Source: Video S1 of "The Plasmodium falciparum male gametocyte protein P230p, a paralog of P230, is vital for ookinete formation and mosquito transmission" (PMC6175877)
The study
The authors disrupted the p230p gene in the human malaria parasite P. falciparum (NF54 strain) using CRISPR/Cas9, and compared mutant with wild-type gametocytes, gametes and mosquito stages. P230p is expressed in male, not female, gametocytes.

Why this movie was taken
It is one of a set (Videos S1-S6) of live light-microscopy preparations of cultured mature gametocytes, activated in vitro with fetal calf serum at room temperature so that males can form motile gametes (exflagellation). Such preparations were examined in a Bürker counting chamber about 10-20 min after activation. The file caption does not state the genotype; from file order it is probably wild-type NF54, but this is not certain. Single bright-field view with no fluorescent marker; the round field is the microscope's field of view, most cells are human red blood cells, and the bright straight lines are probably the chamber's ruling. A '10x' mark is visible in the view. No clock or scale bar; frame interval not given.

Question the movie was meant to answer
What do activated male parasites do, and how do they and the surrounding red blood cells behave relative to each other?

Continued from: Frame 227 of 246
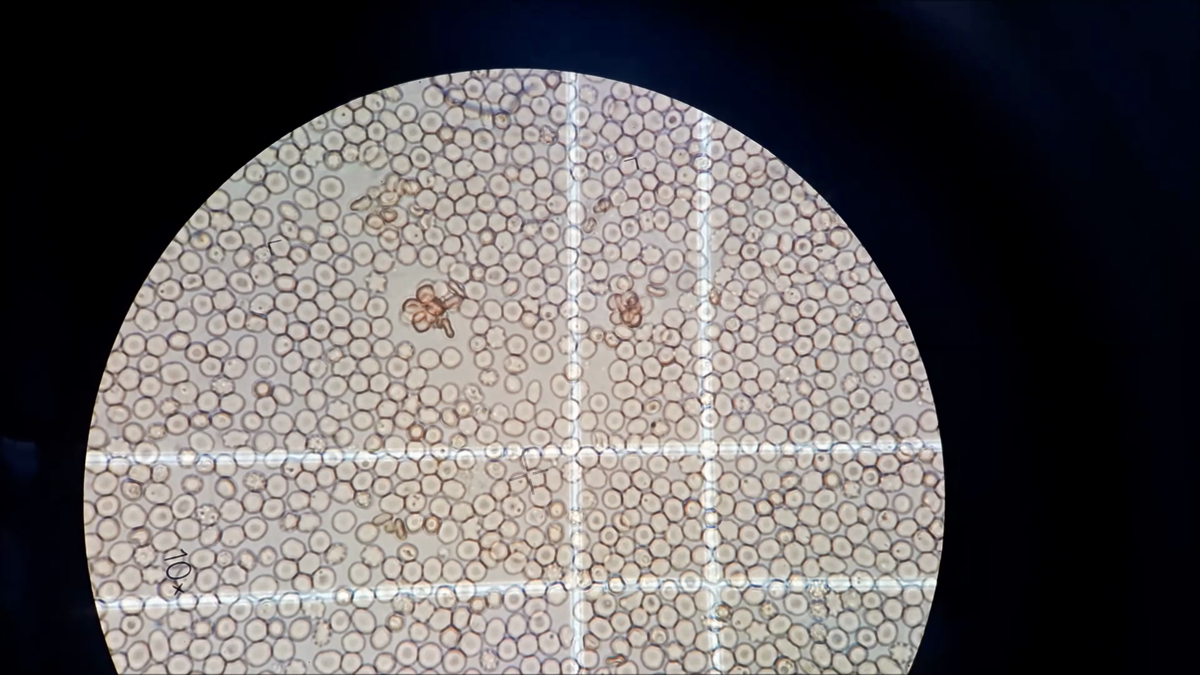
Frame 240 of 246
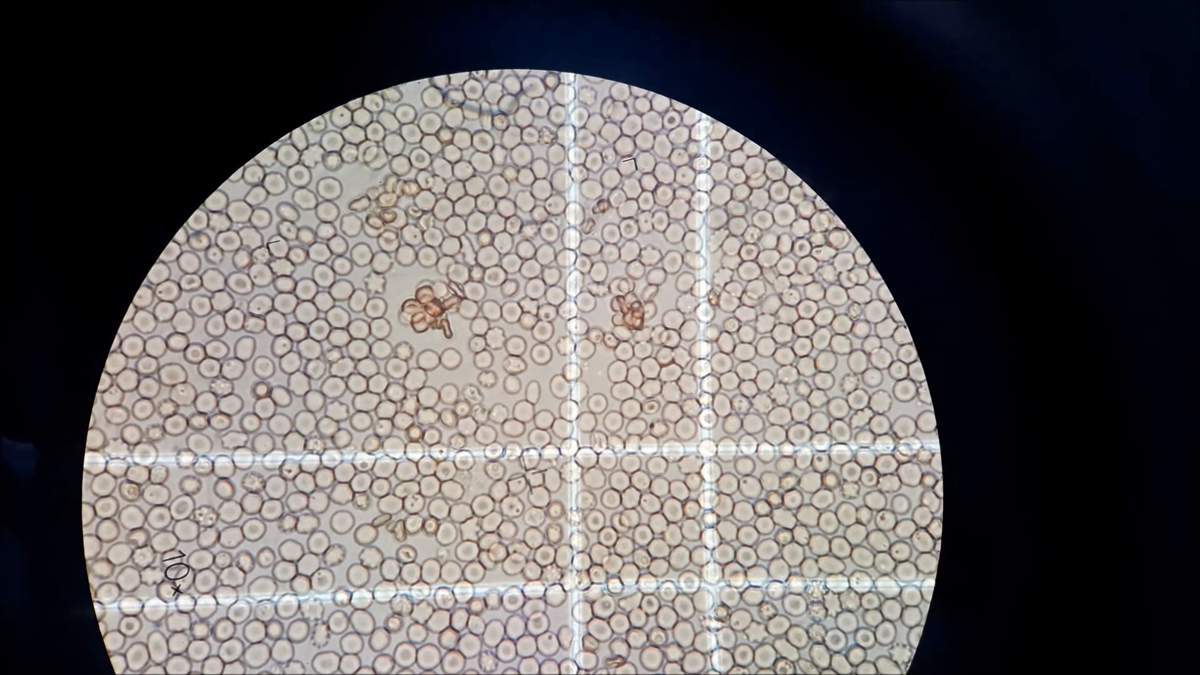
The red cell beside the smaller compact clump is turned again and drawn in. It straightens to a crisp edge-on bar early in the interval, then swings toward the bundle and rolls to a broad, faint oblique face. Its centre moves about a quarter of a cell diameter nearer, so that it now touches the dotted disc at the clump's side. A second turn together with an approach fits a tether or repeated pull, probably by a gamete from the male in the clump, better than a single bump. The flat discs farther out keep their neighbours, so flow remains unlikely.

The bundle repacks strongly and spreads over the same interval. A shared internal motor could drive both movements, though their timing doesn't prove it. In the small outlying group, the first red cell turns crisply edge-on around frames 231-233 as its partner broadens, the two again moving in turn about the pale body. The larger rosette and loosest clump hold together with little change. Whether the tipped cell is captured stays open, and no flagellum is resolved.

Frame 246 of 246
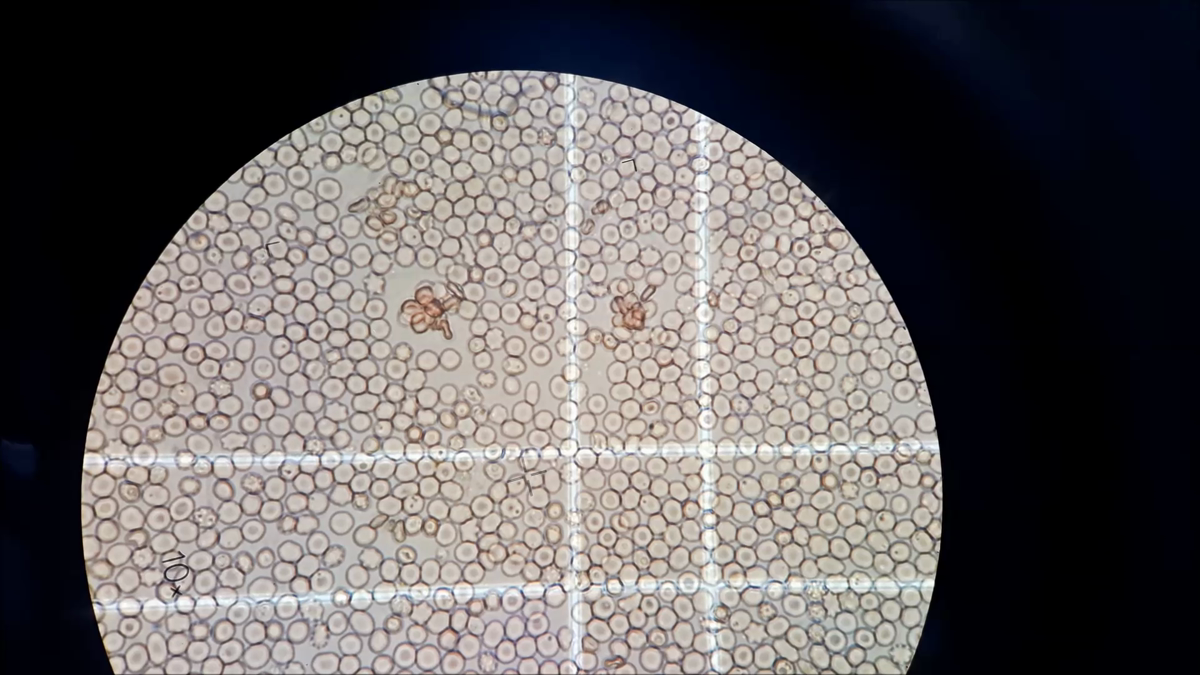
The red cell beside the smaller compact clump is driven up onto its edge a third time, so it is probably tethered to the male or struck repeatedly by one of its gametes. Its faint oblique profile sharpens within about two frames, angled outward from the bundle, with its inner end now close against the clump. It then holds that edge-on pose with only small swings, without clearly joining the bundle. The discs around it stay flat, and passive rocking would not easily raise one cell repeatedly and keep it upright. Meanwhile the bundle's cells repack without losing any.

In the loosest clump the marginal cell turns back towards edge-on, the small outlying group still holds its two red cells about the pale body, and the larger rosette barely changes. The movie therefore ends with lasting adhesion and intermittent, local pulling among otherwise settled red cells, as expected of exflagellation centres that differ in vigour. No flagellum is ever resolved, so beating gametes remain inferred, and with the genotype unconfirmed these movements cannot show what P230p contributes.

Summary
Serum and cooling trigger mature male gametocytes. From other work, each male forms eight flagellum-like gametes [PMC8561384], and an exflagellating male holding more than four red cells is called an exflagellation centre [PMC2851734]. Three red-cell clumps, probably such centres, are already present at frame 1 and persist to frame 246 (no clock, so times are frame numbers). A smaller group of two red cells turns about a pale body. Almost all other red cells lie as a settled layer that keeps its neighbours.

The smaller compact clump is the most active. A dotted disc at its side is flipped on edge at 54-67 and again at about 112-128, lying flat in between and afterwards. A second disc is drawn in by about 0.8 of a cell diameter at 145-173, moves partly back at 203-212, and is tipped on edge from 213, at 229-231 and from 241. The bundle narrows at 173-183, is quieter at 187-193 and loosens by 212. The loosest clump's cells keep tilting, with one large swing at 115-130. The larger rosette barely changes beyond a slow pivot of its projecting cell (38-69). Beating gametes probably supply the force, and the attachments outlast each pull.

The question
The movie answers this partly. Red cells in the clumps stay bound while being moved locally, and neighbouring discs stay put, which argues against flow. The best evidence for living males is the repeated flipping of two discs beside the smaller clump and the drawing-in of one of them. That approach is the only clear recruitment, it partly reverses, and no complete release is seen. Even in its quiet spell this clump moves more than twice as much as the equally dense rosette. No flagellum, gamete emergence or clump formation is visible, so the male's own behaviour is inferred. Video S2, a closer view of the same field, again shows a restless small clump and a quieter rosette. Videos S3 and S4 show local jerking of small bodies without large clumps; in S4 one such body moves over discs that stay flat. Those genotypes are also unstated here, so P230p's role remains open. In other work, *P. falciparum* males lacking the related protein P230 fail to attach to red cells and form fewer centres [PMC2851734].

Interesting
1. *Clumps differ in vigour.* The larger rosette hardly moves while the smaller clump keeps rearranging. Its male may be spent, or its cells packed too tightly to move. The difference is clear, the cause uncertain. Time-lapse from activation, with a motility dye or tubulin reporter, would separate these.

2. *Discs beside the bundle are flipped and shifted one after another.* A gamete may reach or tether them about one cell width away (moderately sure). High-speed, high-magnification phase contrast would show any link. Blocking axoneme motility after clumps form should stop the flipping.

3. *Two red cells turn in alternation about a small pale body, far from any clump.* First one and then the other stands edge-on (frames 1-30, 61-79, about 190-230 and 231-233). A male with few cells, or a free gamete, could be working between them (moderate confidence); the body could also be debris. Two cells are too few for a centre by the usual definition. Labelling male gametes and red-cell membranes, and filming non-activated controls, would test this.

